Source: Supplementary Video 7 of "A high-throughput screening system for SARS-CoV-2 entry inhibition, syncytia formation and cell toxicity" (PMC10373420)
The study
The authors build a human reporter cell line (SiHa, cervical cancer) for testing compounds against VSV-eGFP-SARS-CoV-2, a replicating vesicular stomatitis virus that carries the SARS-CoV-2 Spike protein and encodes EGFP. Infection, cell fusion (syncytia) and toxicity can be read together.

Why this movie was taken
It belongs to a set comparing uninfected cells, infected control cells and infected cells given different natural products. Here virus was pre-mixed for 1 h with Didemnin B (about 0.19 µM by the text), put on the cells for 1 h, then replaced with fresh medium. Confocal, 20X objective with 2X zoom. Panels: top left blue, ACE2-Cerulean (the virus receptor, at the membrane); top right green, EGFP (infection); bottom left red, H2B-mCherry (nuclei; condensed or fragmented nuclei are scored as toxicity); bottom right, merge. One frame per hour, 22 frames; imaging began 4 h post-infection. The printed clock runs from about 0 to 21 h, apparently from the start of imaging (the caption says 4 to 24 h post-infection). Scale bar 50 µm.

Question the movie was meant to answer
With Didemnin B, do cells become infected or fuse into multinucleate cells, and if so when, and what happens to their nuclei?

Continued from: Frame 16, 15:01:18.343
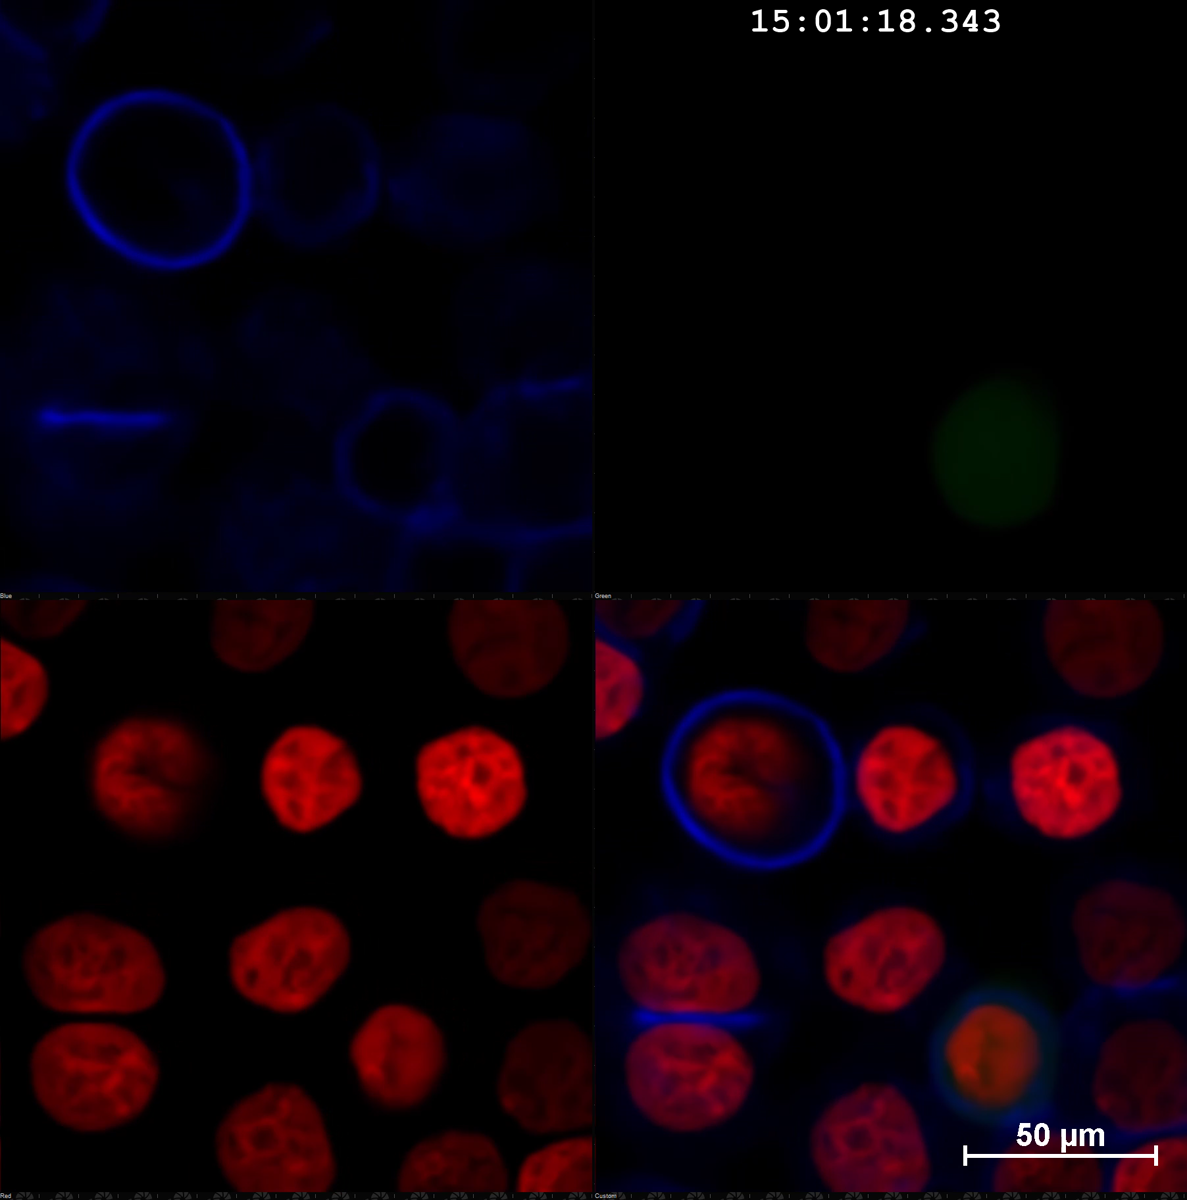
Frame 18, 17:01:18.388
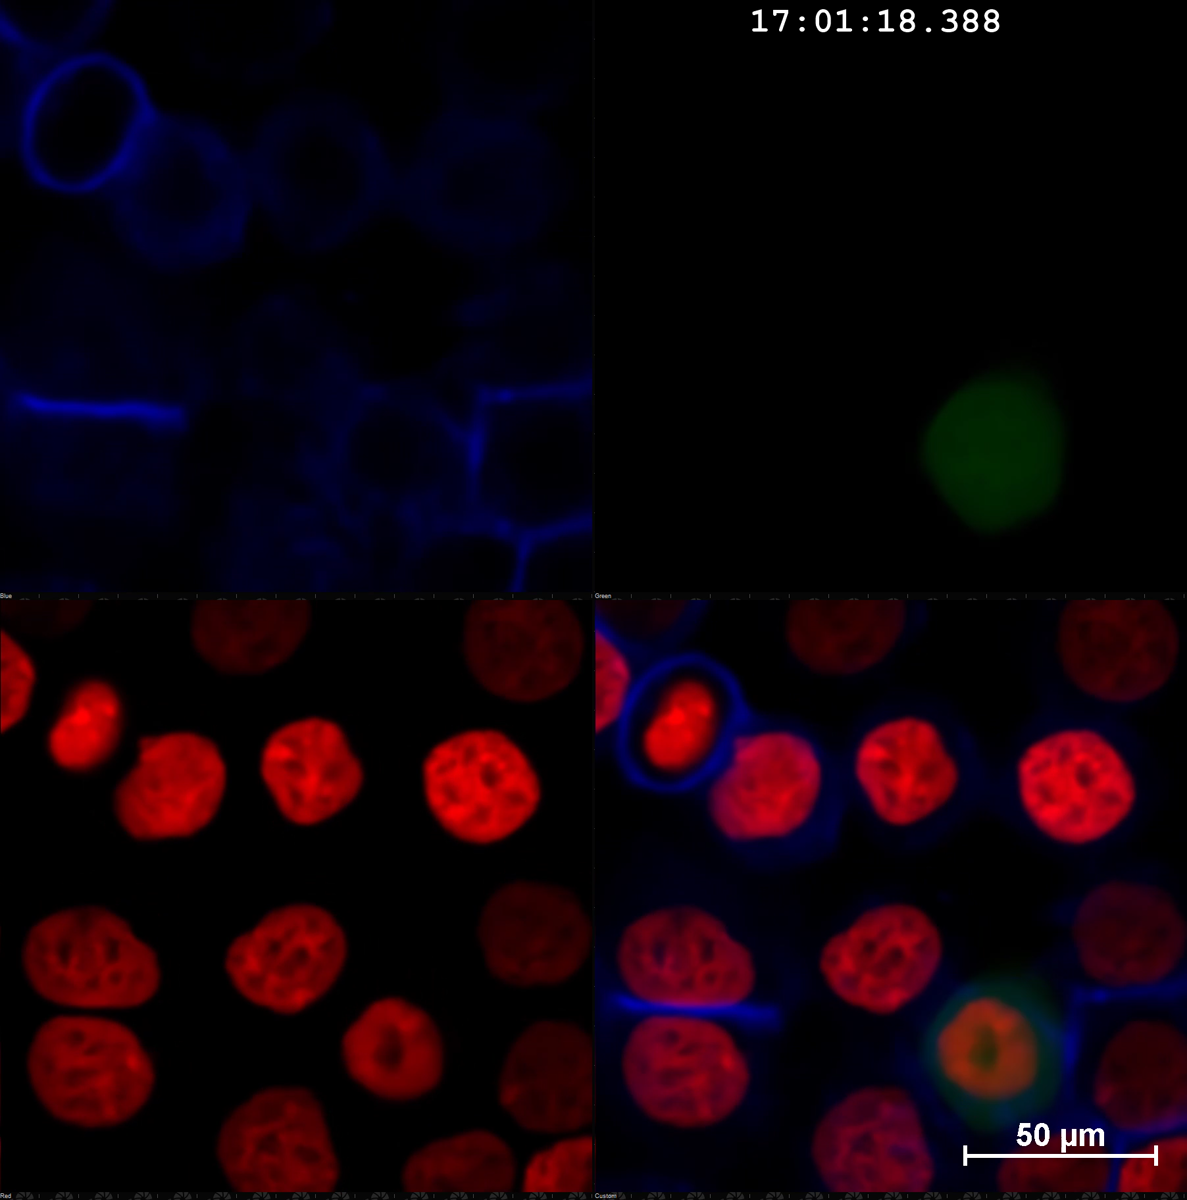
The ACE2-rich cell divides. Its chromosomes form an irregular, plate-like mass by about 20 h post-infection, with some chromatin still off the plate, and an hour later two nuclei lie in separate ACE2 outlines. They are therefore probably daughters after cytokinesis, not a syncytium. So the earlier streaking was probably mitotic condensation, not toxicity. The daughters differ: one is small and rounded with a compact nucleus, the other broader with dimmer ACE2 and a nuclear profile nearly twice as large. Unequal respreading or section height could explain this.

Protein synthesis is needed to enter and pass through mitosis (PMC2946930), so translation is probably working here. Recovery from a full block is not the obvious reason: in HCT116 cells, 0.1 µM Didemnin B for 4 h abolished protein synthesis for at least 22 h after washout (PMC9584604). This briefer exposure may never have stopped translation in this cell. H2B-mCherry points the same way: by now surviving interphase nuclei are about 1.3 to 1.8 times brighter than at the start, without shrinking or sharpening. With EGFP still absent, no productive infection fits the dividing cell better than a lasting translation block.

EGFP keeps rising in the infected cell without spreading to neighbours. That cell's sectioned area grows by about 15% and becomes more angular, suggesting partial reattachment. The central hole in its intact nucleus rounds up and widens, as a nucleolus could. The pressed neighbours keep their border.

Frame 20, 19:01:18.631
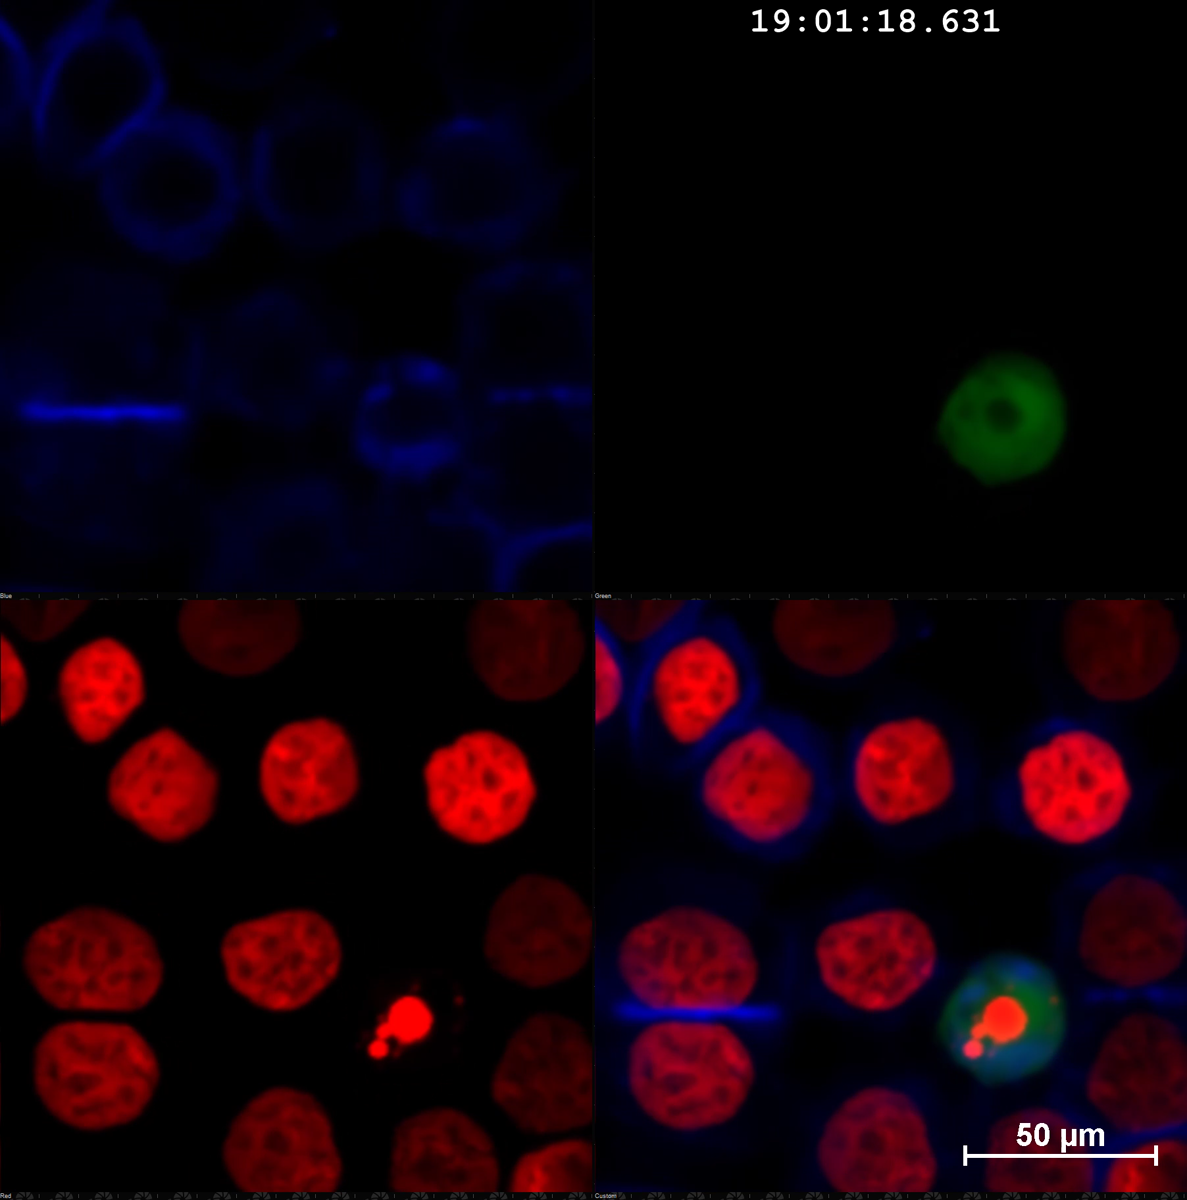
The infected cell dies, most likely by apoptosis. Between about 21 and 22 h post-infection its nucleus collapses into small, very bright chromatin bodies while the cell shrinks and throws out EGFP-filled blebs, one carrying a chromatin fragment. An hour later the cell is rounder, with one dense chromatin ball and small satellites. These are fragments of one nucleus, not the gathered nuclei of a syncytium. EGFP is still retained, arguing against lysis, and is excluded from the compacted chromatin. EGFP becomes about 1.6 times brighter as the sectioned area falls by about a third, with its total in the section almost unchanged, so this step is mainly concentration by shrinkage. ACE2 becomes brighter, patchy and partly internal, probably as membrane folds or is internalised.

VSV matrix protein can induce apoptosis (PMC4474437), and a 2 h pulse of Didemnin B kept killing Jurkat cells after washout (PMC9584604). EGFP-negative neighbours stay intact, which favours a viral contribution. Yet in the untreated infected control, EGFP-filled cells and their syncytium are still whole at this age, while one EGFP-negative cell collapses. Drug sensitisation or chance therefore remains possible for this single death.

The small daughter's nucleus expands by about a third and its sibling keeps its larger size. Both regain nucleolus-like holes, supporting normal mitotic exit. The pressed neighbours remain unfused.

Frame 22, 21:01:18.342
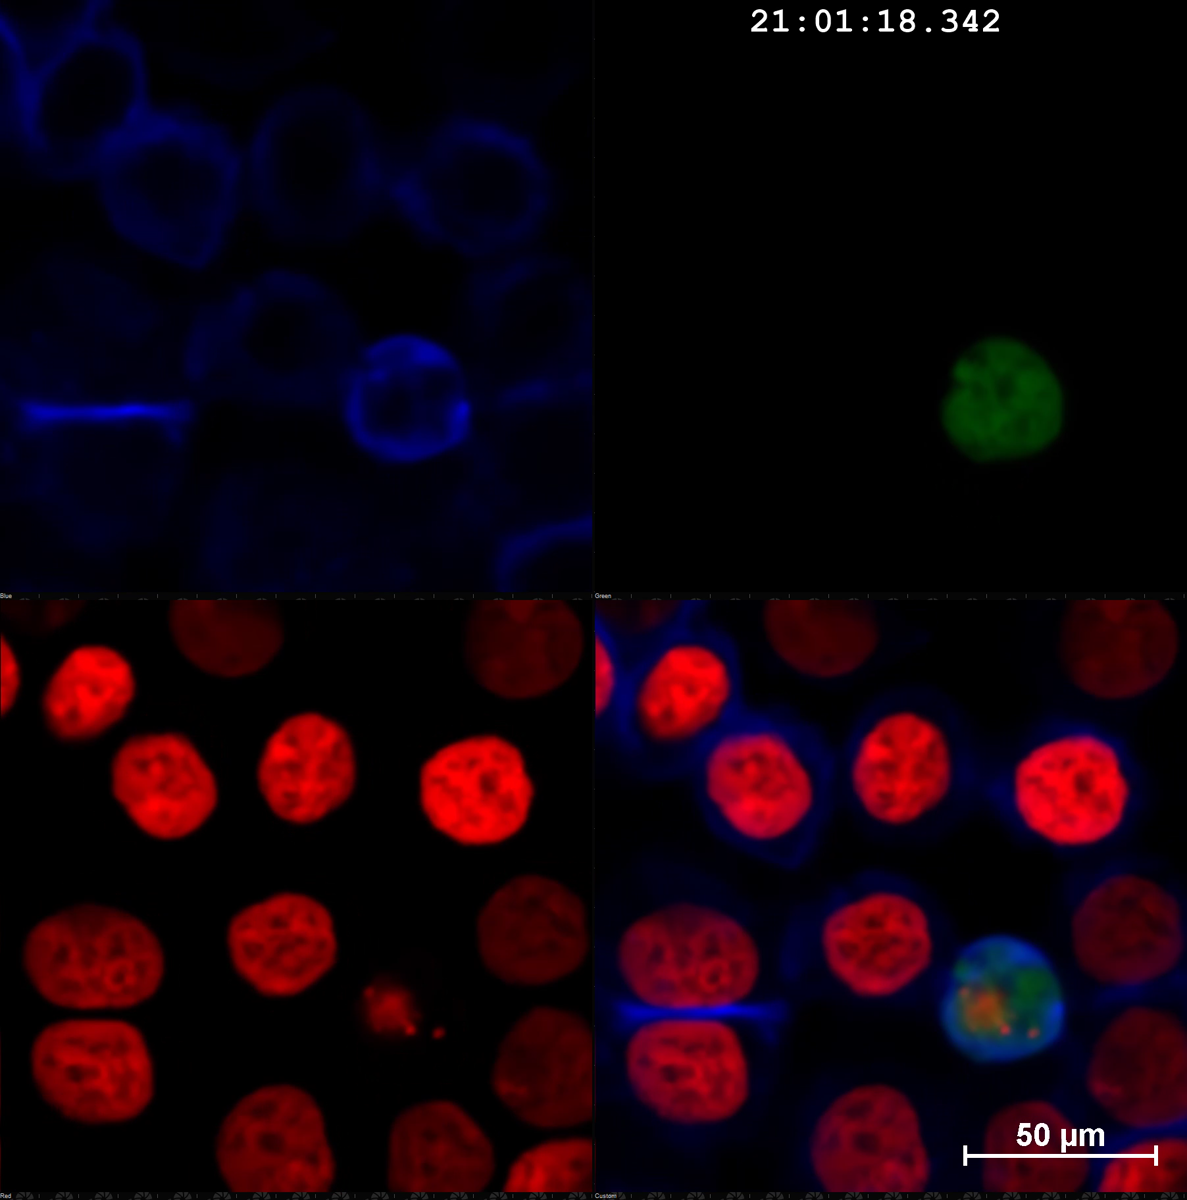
The infected cell remains a rounded apoptotic body rather than bursting. EGFP stays inside a now nearly complete ACE2 ring, so the plasma membrane still holds soluble protein and there is no sign of lysis. EGFP becomes slightly dimmer and mottled with dark pockets, probably vacuoles or packed organelles. The chromatin ball stays dense for an hour, then gives way to a dim, blurred patch with a few small bodies. Chromatin breakdown could do this, but the blur and the changed ACE2 profile suggest the mass has at least partly moved out of the section.

At about 25 h post-infection by the clock, no neighbour shows EGFP, even those beside the dying cell. Few infectious progeny, lingering inhibition or too little time could explain this. The pressed neighbours keep their ACE2 border, and surviving nuclei remain intact.

In this field, Didemnin B treatment therefore ends with one late infection and death, no syncytium, and no widespread nuclear toxicity. The untreated infected control differs sharply: first EGFP at about 5 h, four EGFP-positive cells by 11 h, and fusion from about 12 h into a large multinucleate cell. The contrast fits reduced entry or partly inhibited viral expression. A complete, lasting translation block does not fit cells that divide and whose nuclei gain H2B. One field per condition cannot exclude an uneven dose of virus, so the effect is suggestive and its step unknown.

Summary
These SiHa cells display ACE2 for Spike to bind. After entry, the viral polymerase and host ribosomes make EGFP and new Spike, which can fuse neighbouring cells. Didemnin B is known to bind eEF1A and inhibit translation. From about 4 to 13 h post-infection (clock 0 to 9 h) no cell showed EGFP, and cells stayed separate. One cell rounded by about 12 h, showed faint EGFP from about 14 h, and brightened steadily without sharing EGFP with its neighbours. Between about 21 and 22 h its chromatin collapsed and it blebbed, probably in apoptosis. By 25 h it was a rounded body that still held EGFP, so it had not visibly lysed. The ACE2-rich cell stayed EGFP-negative, formed a plate-like chromosome mass at about 20 h and had two daughters at 21 h; the smaller daughter's nucleus then expanded. Two pressed neighbours kept an ACE2 border to the end. Other visible nuclei stayed intact.

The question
The movie answers this partly. Infection became visible in one cell, as a trace at clock 10 h and clearly by 15 h. No syncytium formed: EGFP stayed in that cell, ACE2 separated the pressed neighbours (clock 6 to 21 h), and the paired nuclei at 17 h were probably daughters of a division. The infected nucleus condensed and fragmented between clock 17 and 18 h, leaving remnants at 21 h, while EGFP-negative nuclei stayed intact. In the untreated infected control of the set, EGFP began at about clock 1 h and cells fused from about 8 h into a large multinucleate cell. The difference suggests that treatment delayed and limited infection. With one small field each, uneven infection remains possible, and the movie cannot show whether the drug acted on entry or translation, or contributed to the death. Replicate fields and a drug-only control are needed.

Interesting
Rounding preceded visible EGFP in the infected cell by about two hours. Viral matrix protein may act before the reporter is detectable, or a rounded, stressed cell may be more permissive. The order holds only for detectable EGFP at hourly sampling, and the cause is uncertain (n = 1). Track many cells, with a matrix-mutant virus and a more sensitive early reporter.

H2B-mCherry became about 1.5 to 2.2 times brighter in five trackable interphase nuclei, with little loss of area or change in edge sharpness, and one cell divided. Continuing translation would explain both. That is surprising, because in HCT116 cells a higher-exposure pulse of Didemnin B blocked synthesis for at least 22 h after washout (PMC9584604). The effective dose here may have been too low or too brief. Confidence is moderate; drifting illumination could still brighten nuclei. Measure puromycin incorporation and whole-nucleus H2B over time, with and without drug.

ACE2 became a sharp, straight, lasting line between the pressed neighbours, about twice as bright at the end as when the nuclei first drew close. Receptor may accumulate or be stabilised at the contact, or two upright membranes may simply add their signals. The line is clear, but enrichment is a guess. Compare ACE2 with a general membrane dye in z-stacks, and measure its recovery after photobleaching.

